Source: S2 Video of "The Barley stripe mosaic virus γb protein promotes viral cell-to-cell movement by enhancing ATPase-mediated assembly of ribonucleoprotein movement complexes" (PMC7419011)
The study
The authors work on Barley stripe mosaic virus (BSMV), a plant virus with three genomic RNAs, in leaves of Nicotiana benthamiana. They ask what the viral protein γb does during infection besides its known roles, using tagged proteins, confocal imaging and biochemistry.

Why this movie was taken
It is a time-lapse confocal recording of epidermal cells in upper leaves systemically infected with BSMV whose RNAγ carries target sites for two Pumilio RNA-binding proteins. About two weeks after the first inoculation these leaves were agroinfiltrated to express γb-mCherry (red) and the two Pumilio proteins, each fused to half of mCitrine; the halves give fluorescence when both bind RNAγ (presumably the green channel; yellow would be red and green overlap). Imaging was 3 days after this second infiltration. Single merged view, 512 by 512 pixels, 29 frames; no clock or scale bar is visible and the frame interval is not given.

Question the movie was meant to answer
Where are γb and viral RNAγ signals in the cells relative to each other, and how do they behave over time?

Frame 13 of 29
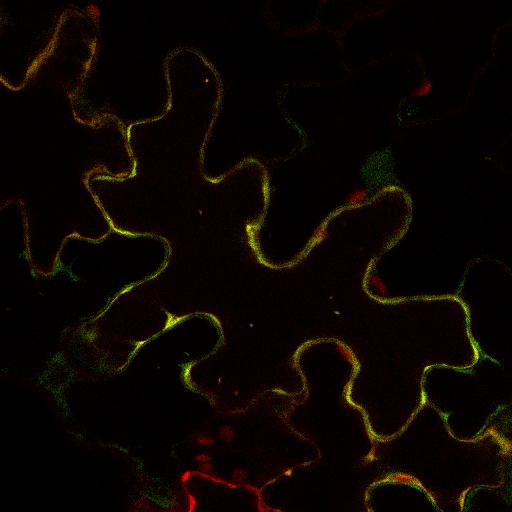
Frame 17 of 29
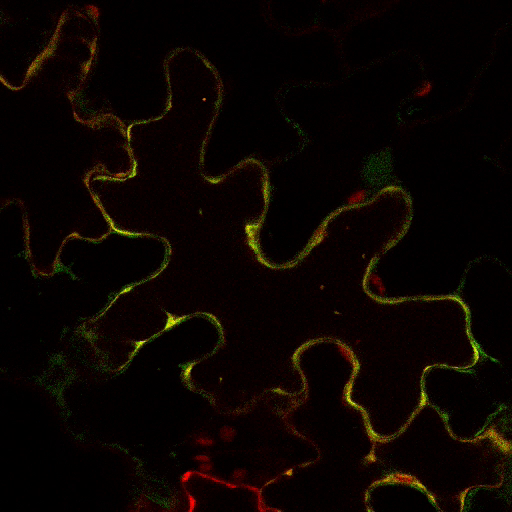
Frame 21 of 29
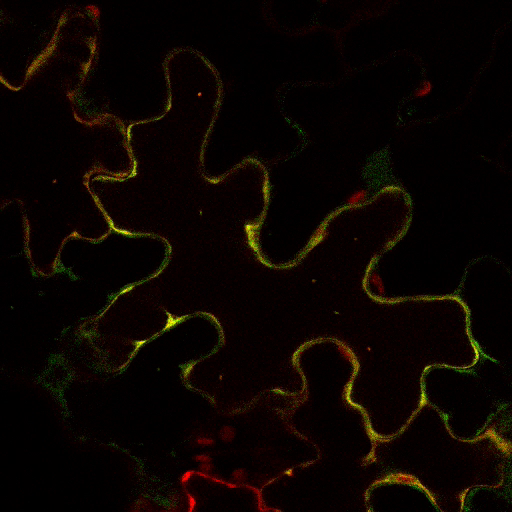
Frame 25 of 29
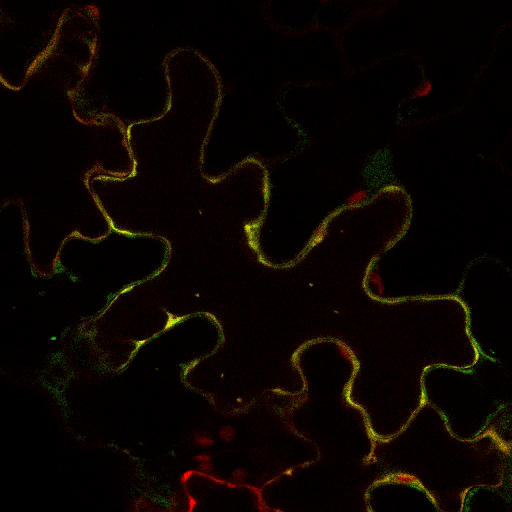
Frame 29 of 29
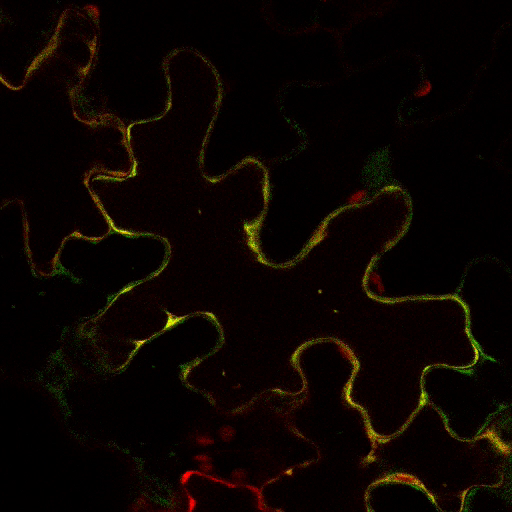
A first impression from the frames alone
A γb-mCherry-rich speck appears against a chloroplast-like body, steps away, and probably stays in the area with little RNA reporter. Seen: in frame 16 a compact mCherry-rich speck touches the lens-shaped body on the cortex. Specks lie progressively farther into the interior in frames 17-18 and slightly to the side in frame 19. After a gap, a similar speck occupies almost the same place in frames 21-23, with little or no RNA reporter. The notes treated these as separate brief events. Read as one track, this is the longest-lived candidate for a γb body without RNA. Known: BSMV replicates at chloroplasts and γb is recruited there. Inference: it could be a γb body or chloroplast-derived vesicle leaving the organelle, or an unrelated particle passing by. Identity across frames 16-19 and across the gap is not proven, and autofluorescence is possible.

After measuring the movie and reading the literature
Red speck passes chloroplast lying in neighbouring cell
A small red-rich particle does drift for several frames beside a chloroplast-like body, but in this image plane that body lies on the neighbouring cell's side of the shared wall, so nothing here shows a particle leaving a chloroplast.

What cannot be tested comes first. The movie has no chlorophyll channel, spectrum, z-stack or uninfiltrated control, so whether the speck holds γb, and whether the lens body is a chloroplast, rest on colour and shape. S1 Video cannot help. This is one event in one cell.

The speck is real. It is seen in seven of the eight frames from 16 to 23, weak in 17 and insecure in 20, and absent from its place before and after. One visiting particle is the likely reading, but the linked chain is no longer than time-shuffled detections can produce, so identity is unproven. It is red-rich: green is about 0.3 of red, or 0.15 after allowing for false blue from video compression. A nearby static speck measured the same way has a median of 0.84, so the low ratio is unlikely to be scatter alone. Green is nevertheless present in several frames.

The contact with the body is what fails. Beside the body the averaged cortex is two cytoplasmic lines with a dark gap, the two cells on either side of a wall. At the body the neighbour-facing edge bulges by about five pixels, while the edge facing the central cell does not move outward at all. The speck in frame 16 is on the central cell's side. To come from that body it would have had to cross the wall. Two points count against this reading: the gap is not resolved directly under the body, and the body's blurred red tail reaches the speck's radius. A central-cell chloroplast out of plane is also possible.

The speck is not unique. Of 17 mobile tracklets with at least three detections in this cell, three are red-rich, and the other two never come closer than 15 and 26 pixels to a cortex. The focal speck moves outward, doubles back and lingers, ending 19 pixels from its start. This fits passive wandering as well as transport; the mechanism is untested. An apparent excess of specks near chloroplast-like bodies was invalid through repeated sightings and a misplaced body, so that question remains open.

The source paper reports mobile γb-RNA granules from this movie and shows a different one in Fig 3D. Its chloroplast starting point is a drawn model. Earlier work places γb and RNA at chloroplasts in stills. What remains is the minor point that some moving specks are red-rich. The proposed departure from a chloroplast is not supported and should be dropped.

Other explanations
1. γb body or vesicle leaving this chloroplast. For: f16-18 go outward; the paper's model starts vRNPs at chloroplasts (Fig 9). Against: body on the far side of the shared wall; motion turns back at f19 and lingers. About 3%. A hidden central-cell chloroplast as source: a further 5%.
The next three concern what the speck is and are sub-cases of the best explanation:
2. γb granule with little RNA reporter. For: γb-mCherry is expressed and γb granules move (paper). It is not only measurement scatter: a nearby static speck has corrected G/R median 0.84 (0.29-1.48, 27 frames; its lowest values may be contaminated by passing red specks) against 0.07-0.23 here. Against: no raw channels. About 40%.
3. Particle in or on the vacuole with mCitrine lost or acid-quenched. For: jitter in a dark interior with slight red haze (red 7.4 against 4.4 in the neighbour lobe). Against: no vacuole or pH marker; yellow specks share the interior. About 25%.
4. Autofluorescent particle. For: corrected G/R 0.15, against uncorrected 0.15 in the lens body. Against: nothing spectral. About 25%.
5. Noise or codec: excluded for the speck's presence; exact colour at 2-3 px is unreliable.
6. Different particles before and after the gap: about 25%.

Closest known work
PMC7419011 (source, opened) is nearest: mobile γb-RNA granules from this movie. Different: it stresses red-green overlap and does not follow this speck or test origin. Left as new: only that 3 of 17 mobile tracklets in one cell are red-rich, of unknown nature.
PMC5397070 (opened): same RNA reporter; RNA and γb at chloroplasts and RNA puncta in cytoplasm, as stills; without Pumilio sites only low background or large nonspecific aggregates. No departing particle.
PMC12221039 (opened): review of γb locations and of autophagy and vacuole effects, relevant to rival 3.
PMC3529358 (opened): mRFP-TGB2 of potato mop-top virus in mobile granules and on chloroplast envelopes, with chlorophyll checked by spectrum; no γb.
PMC12602120 (opened): live imaging of chloroplast pieces released and carried to the vacuole, in Arabidopsis with a stroma marker; the kind of evidence missing here.
PMC6096602, PMC8762549: not in the open collection, not read.

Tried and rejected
First cell mask joined cells and the script crashed; replaced by a watershed that adds a piece at lower left and cuts off the far right lobe, so counts are approximate and cover most of the cell. Chain length as proof of one track: failed. Bridging by frame 20: only suggestive. Specks near chloroplast-like bodies: detections within 30 and 40 px were about 1.9 times area expectation (22 and 41 of 143), which goes against my reading, but it counts repeated sightings and one of the four body positions I entered was wrong (a check places it near (321,237)); invalid either way, so clustering near chloroplasts remains untested. None of the 143 detections used there lay within 15 px of this body (expected 0.2; the f16 speck fell below the distance-from-cortex cut). My earlier statement that the static speck scatters widely enough to explain the low ratio is withdrawn. Drift, duplicates, bleaching: not important.

